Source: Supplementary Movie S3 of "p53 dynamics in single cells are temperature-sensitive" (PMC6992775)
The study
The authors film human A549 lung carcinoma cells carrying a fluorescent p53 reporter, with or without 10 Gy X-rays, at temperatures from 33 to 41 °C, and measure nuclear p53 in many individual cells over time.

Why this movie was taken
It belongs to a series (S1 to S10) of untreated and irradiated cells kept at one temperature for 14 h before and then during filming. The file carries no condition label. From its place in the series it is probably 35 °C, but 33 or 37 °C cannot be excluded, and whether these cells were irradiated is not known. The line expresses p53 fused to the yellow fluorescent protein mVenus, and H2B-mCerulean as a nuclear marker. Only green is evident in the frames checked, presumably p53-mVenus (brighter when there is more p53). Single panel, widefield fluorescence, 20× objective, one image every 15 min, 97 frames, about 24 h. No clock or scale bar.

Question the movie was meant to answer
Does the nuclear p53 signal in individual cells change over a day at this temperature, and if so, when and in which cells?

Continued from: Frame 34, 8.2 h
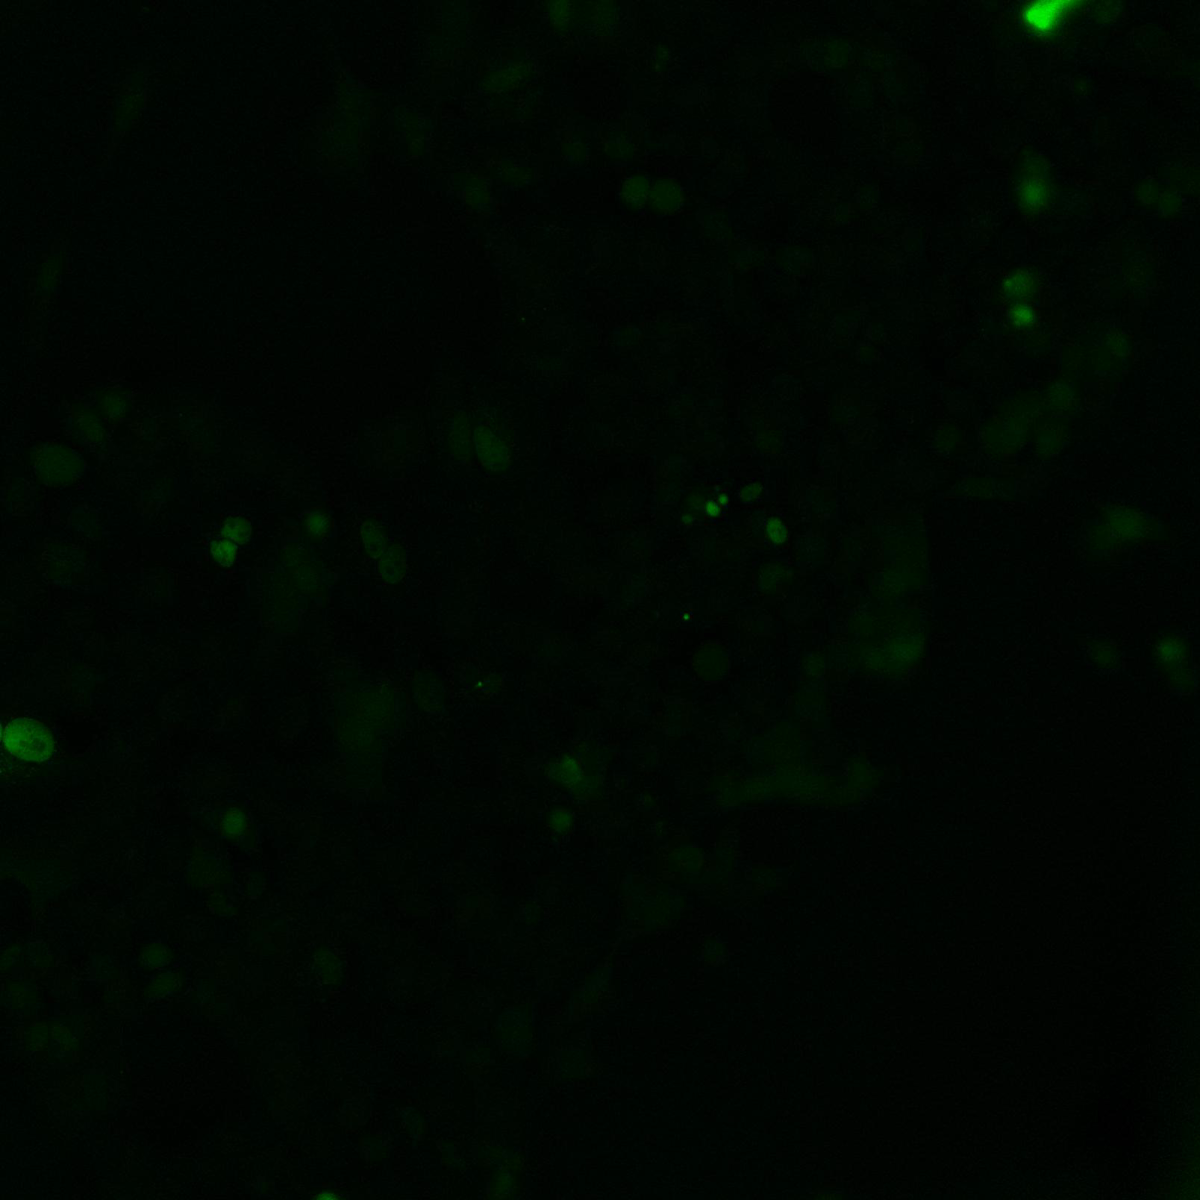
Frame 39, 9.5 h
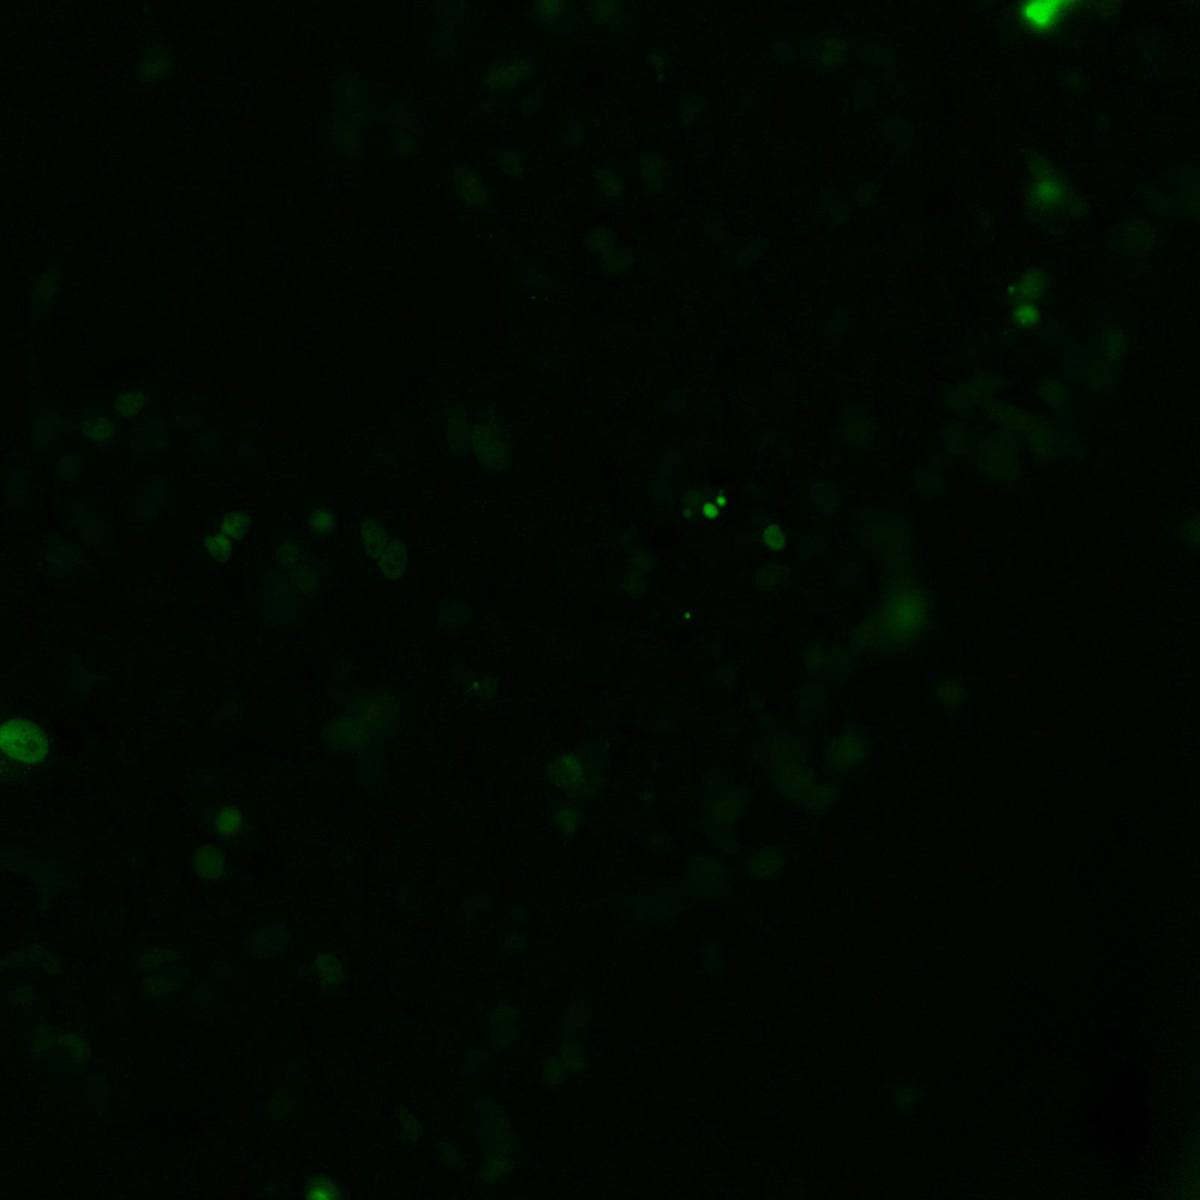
The colony is still dividing and rearranging, with no shared p53 rise. The large oval cell at the left border resolves into two bodies by 8.5 h, confirming the suspected rounding, and they dim by 8.8 h, probably as the daughters flatten. The pair below the upper margin fades over the same short time, again fitting re-spreading rather than p53 destruction.

The lobed nuclear pair on the left goes on losing signal while its lobes stay sharp, so its rise is becoming a pulse. The marginal nucleus keeps its high p53. In the old side-by-side pair, the brighter partner dims again, which weakens the case for induction there. The two beads of the fragmented nucleus become very bright, and their total signal grows about 1.6-fold, more than condensation alone should give. A lower-left cell, faint at 8.2 h, becomes distinct by 9.0 h and stays so. Its round, smooth body could mean mitotic rounding or p53 accumulation; later division or lasting nuclear signal would separate these.

At the free edge, a broad protruding sheet gathers into a compact, brighter, blurred body, probably retracting and thickening. The outward-moving cell leaves the field, while another isolated cell turns back toward the colony, suggesting active migration.

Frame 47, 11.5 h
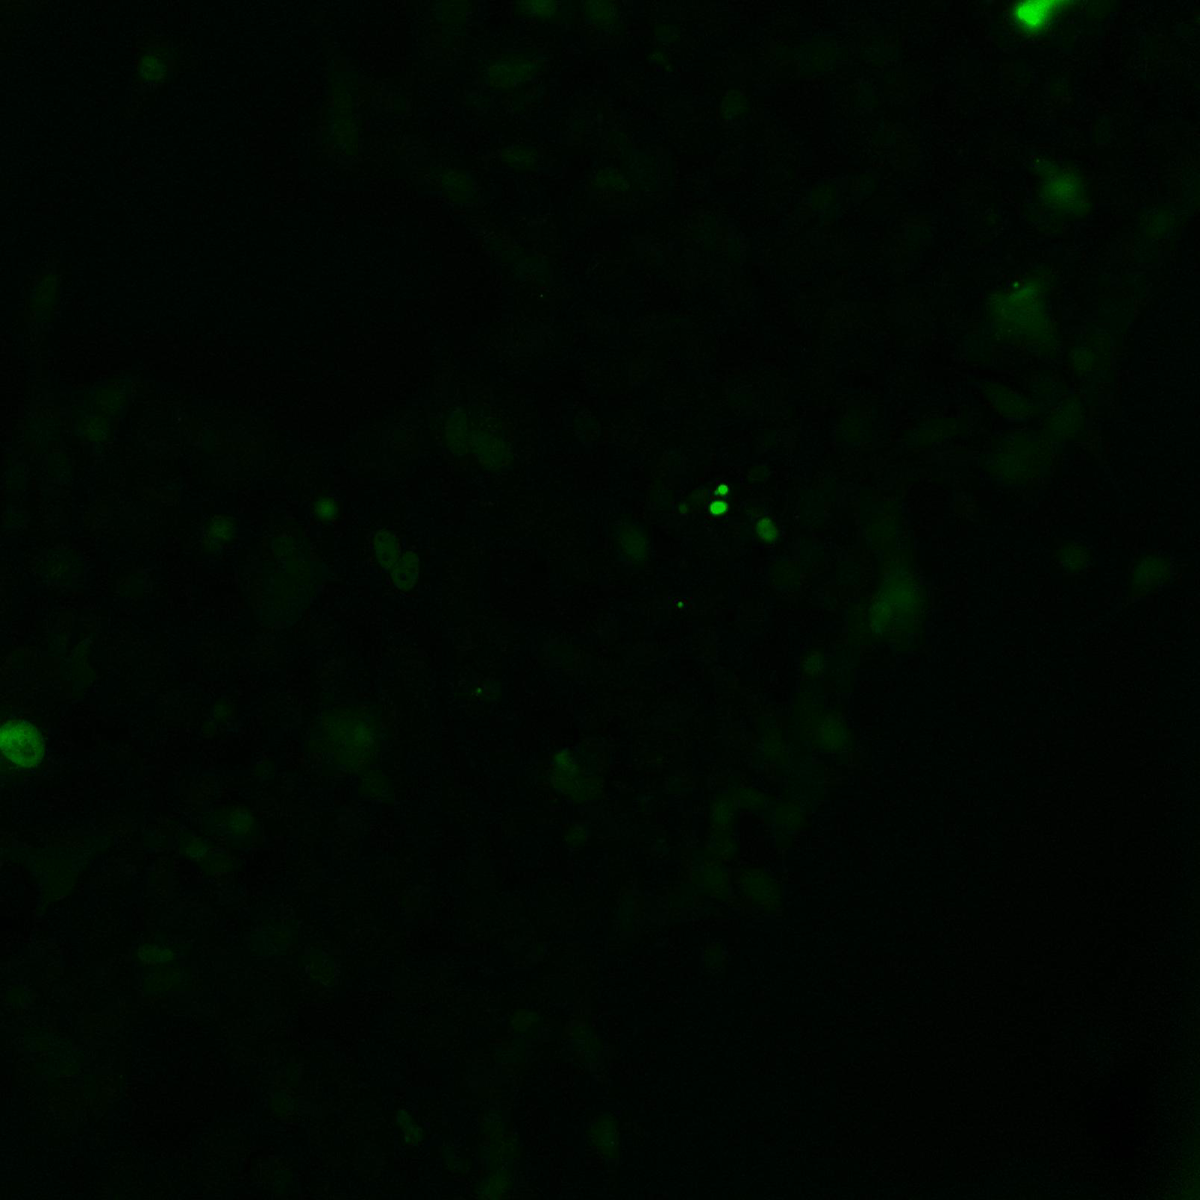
One cell completes a p53 pulse while the colony turns over through mitosis without a shared rise. The lobed nuclear pair on the left falls by 11.5 h to about a third of its maximum, back to its level at the start. Its rise and fall together take roughly eleven hours, while the touching pair close by keeps its signal and dark nucleoli and the marginal nucleus stays high. Those steady neighbours argue against bleaching or a shared focus change.

Of the two round cells at lower left, the lower is a pair by 9.8 h and its daughters then flatten and dim, so mitotic rounding explains the cell left unresolved earlier. The compact nucleus above them loses about half its total signal by 11.5 h. The pair at the left border also fades, probably as its cells flatten.

In the fragmented nucleus, two beads keep brightening, and their total signal is now more than twice that at 8.2 h. Compaction concentrates signal but does not add to it, so reporter or autofluorescent material is probably still accumulating.

Near the right edge, a bright cell that had been compact since the start loses its outline by 10.5 h and becomes a broad, dimmer patch by 11.5 h, fitting late re-spreading or breakdown rather than ordinary division. Beyond the colony, an isolated cell stretches into a thin spindle at 10.5 to 10.8 h. By 11.2 h it is probably the compact cell lying farther out, beside another that entered from the margin.

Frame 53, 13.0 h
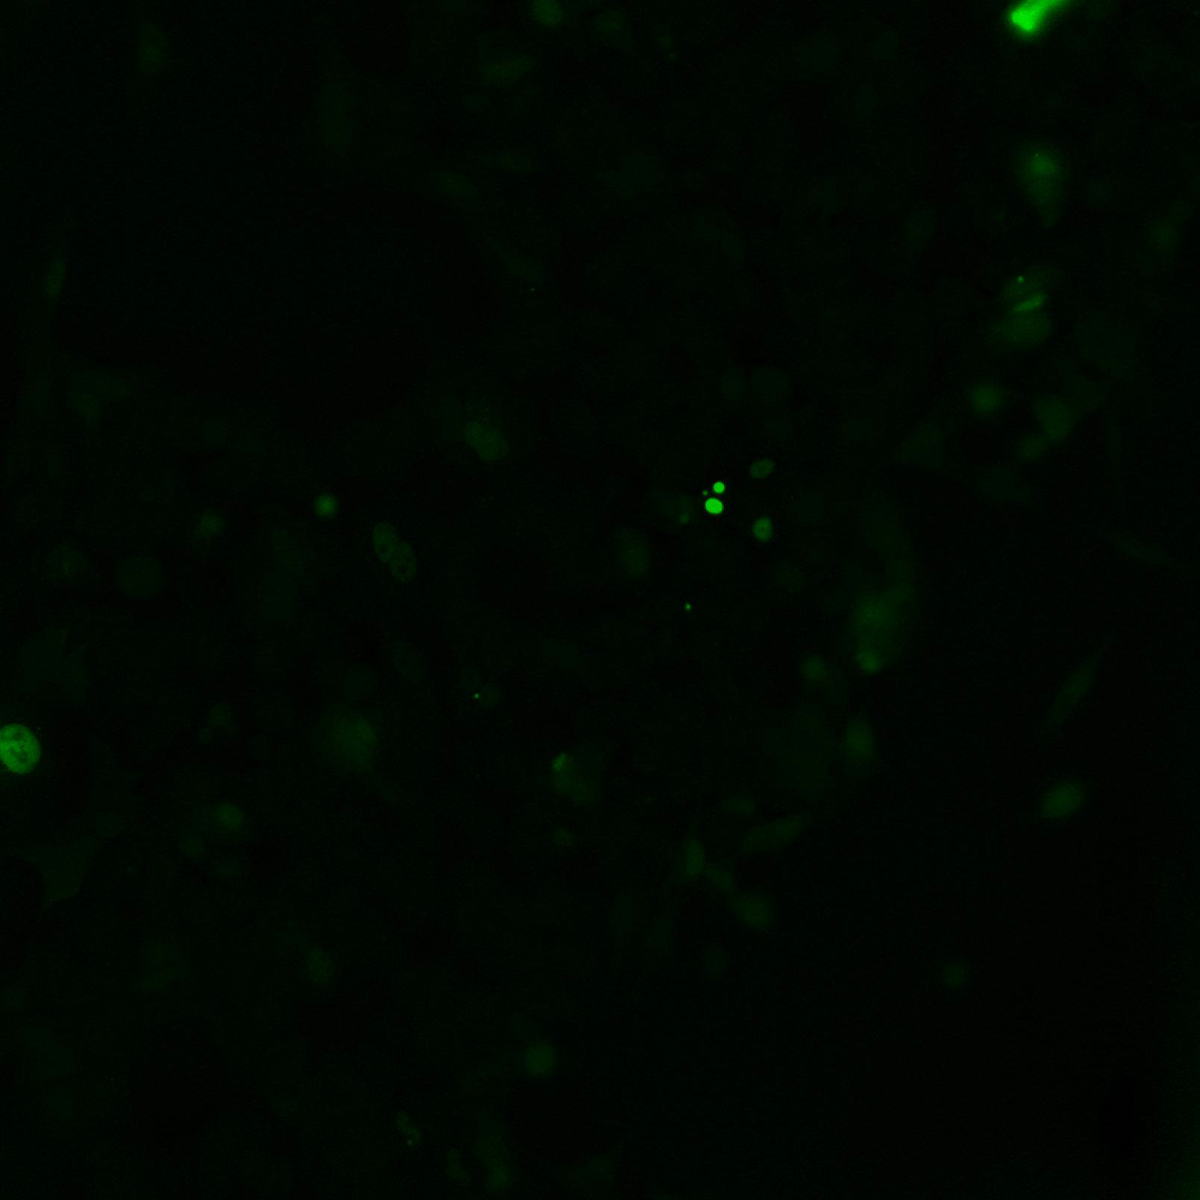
One cell may now be accumulating nuclear p53, while the population still shows no shared rise. Just beside the fragmented nucleus, a small oval nucleus that was barely visible at 11.5 h becomes steadily clearer from about 12.2 h and keeps its outline. Gradual, sustained brightening in a flat nucleus fits stabilised p53 better than mitotic rounding, although its bright neighbour does not rise with it and a local focus change remains possible. The marginal nucleus stays high; the side-by-side pair to the left of the fragments fades modestly.

Near the right border, a roundish cell at 12.2 h becomes two small bodies by 12.5 h, probably another division. Above it, a thin bright bar sharpens within a broad cell patch and persists for about an hour, longer than a metaphase plate usually lasts; an edge-on or overlapping nucleus is more likely.

In the open space, one isolated cell flattens to a faint streak. Another travels along the colony, and two bodies lie there by 12.5 h, one then stretching into a spindle; division or a second migrating cell could explain this.

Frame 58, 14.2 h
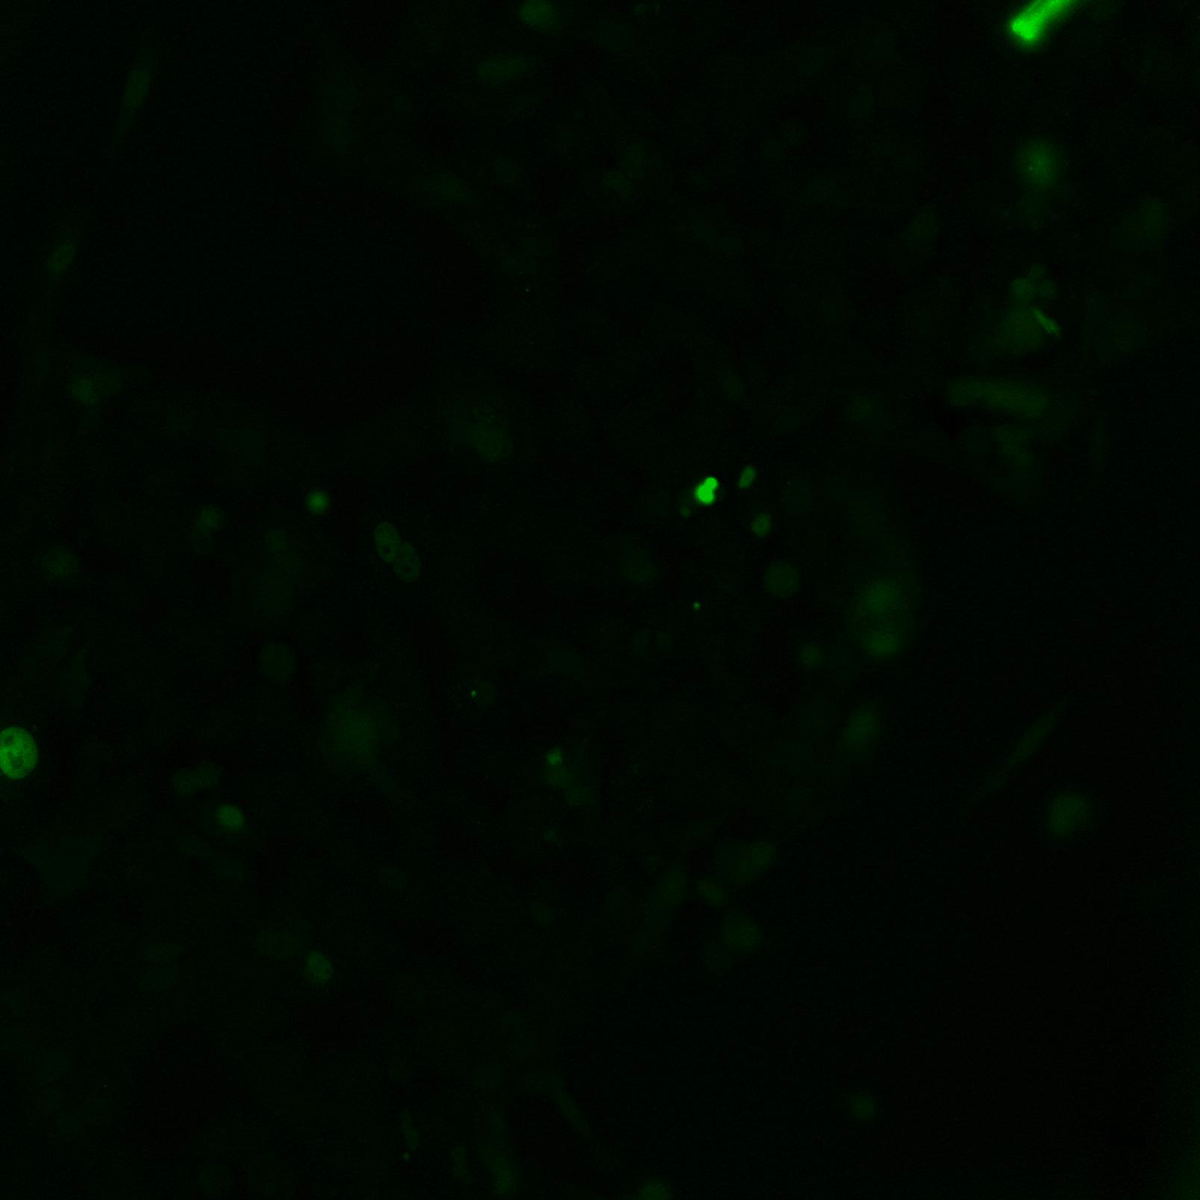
The p53 rise beside the fragmented nucleus continues in one small cell, with still no shared rise. The small oval nucleus keeps a sharp outline and brightens until about 14.0 h, when its total signal is roughly five times that at 11.0 h. It narrows by about a quarter and drifts toward the fragments, but contraction only concentrates fluorescence, so p53 is probably accumulating; a dying cell remains possible. Its neighbour loses some 40% of its total signal over the same time, so the two are not sharing a focus change. The two main beads of the fragments come together by about 14.0 h.

At lower left, the compact nucleus becomes brighter and more defined between 13.5 and 14.2 h, its total signal up more than half from its low near 12.8 h. Having already risen and fallen once before, it may be pulsing, though focus is not excluded. The marginal nucleus stays high. A round cell beside the compact nucleus starts to divide by 14.2 h.

Near the lower margin, a round cell elongates or splits by 13.2 h and then fades, probably dividing and flattening. Near the right border, roundish cells become an elongated patch, fitting re-spreading. Above them the bright bar persists and turns, further disfavouring a metaphase plate, while small lobes appear beside it, possibly early fragmentation. In the open space, the spindle cell lengthens as its neighbour rounds.

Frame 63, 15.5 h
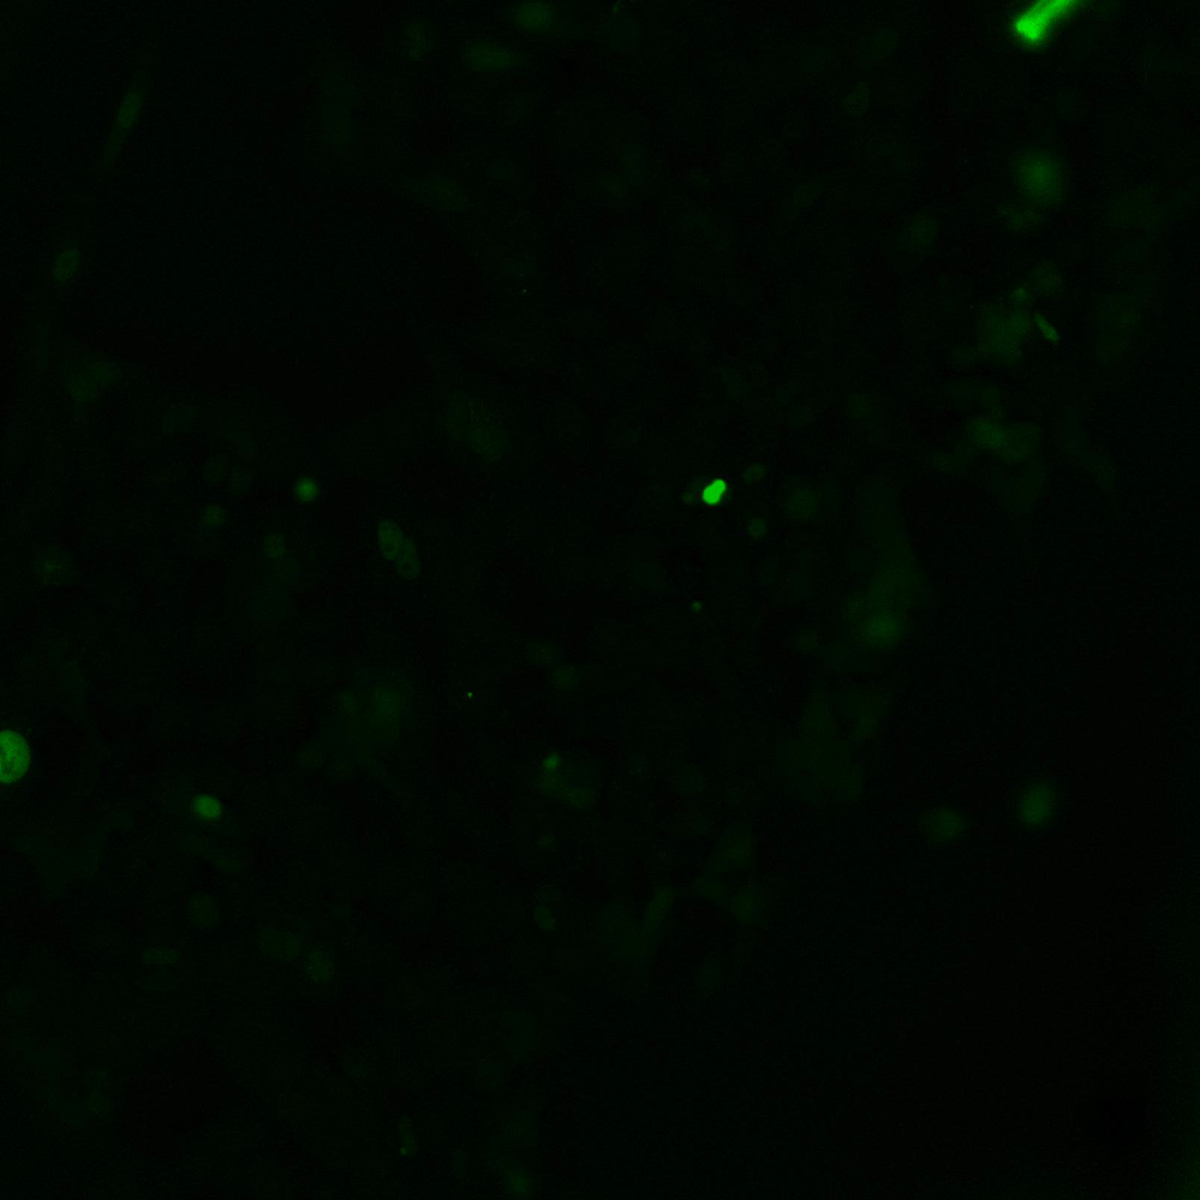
A second small p53 pulse ends while the colony keeps dividing and re-spreading, with no shared rise. The oval nucleus beside the fragments loses more than half its total signal by 15.5 h, keeping its outline, so its rise and fall span only about five hours. Its neighbour, which had brightened from about 2 h to nearly 12 h, has dimmed to about a third of its maximum. The fragments stay bright and touching in a two-lobed form, as a condensed dead nucleus would. Protein loss from sick cells is an alternative to regulated degradation in both fading nuclei.

At lower left, the compact nucleus climbs further as it moves toward the marginal nucleus, to about 2.5 times its low near 12.8 h, while another nucleus farther down fades. This is its strongest rise so far, and fits a recurrent p53 pulse. The marginal nucleus stays high.

Below the fragmented nucleus, a round cell becomes two small bodies by 14.5 h and fades by about 15.0 h, probably a division followed by flattening daughters. At the free edge, a compact cell opens into a broad, faint sheet, spreading its signal thinly. In the open space, the spindle cell shortens into a compact body by 14.8 h, probably releasing its adhesions and retracting.

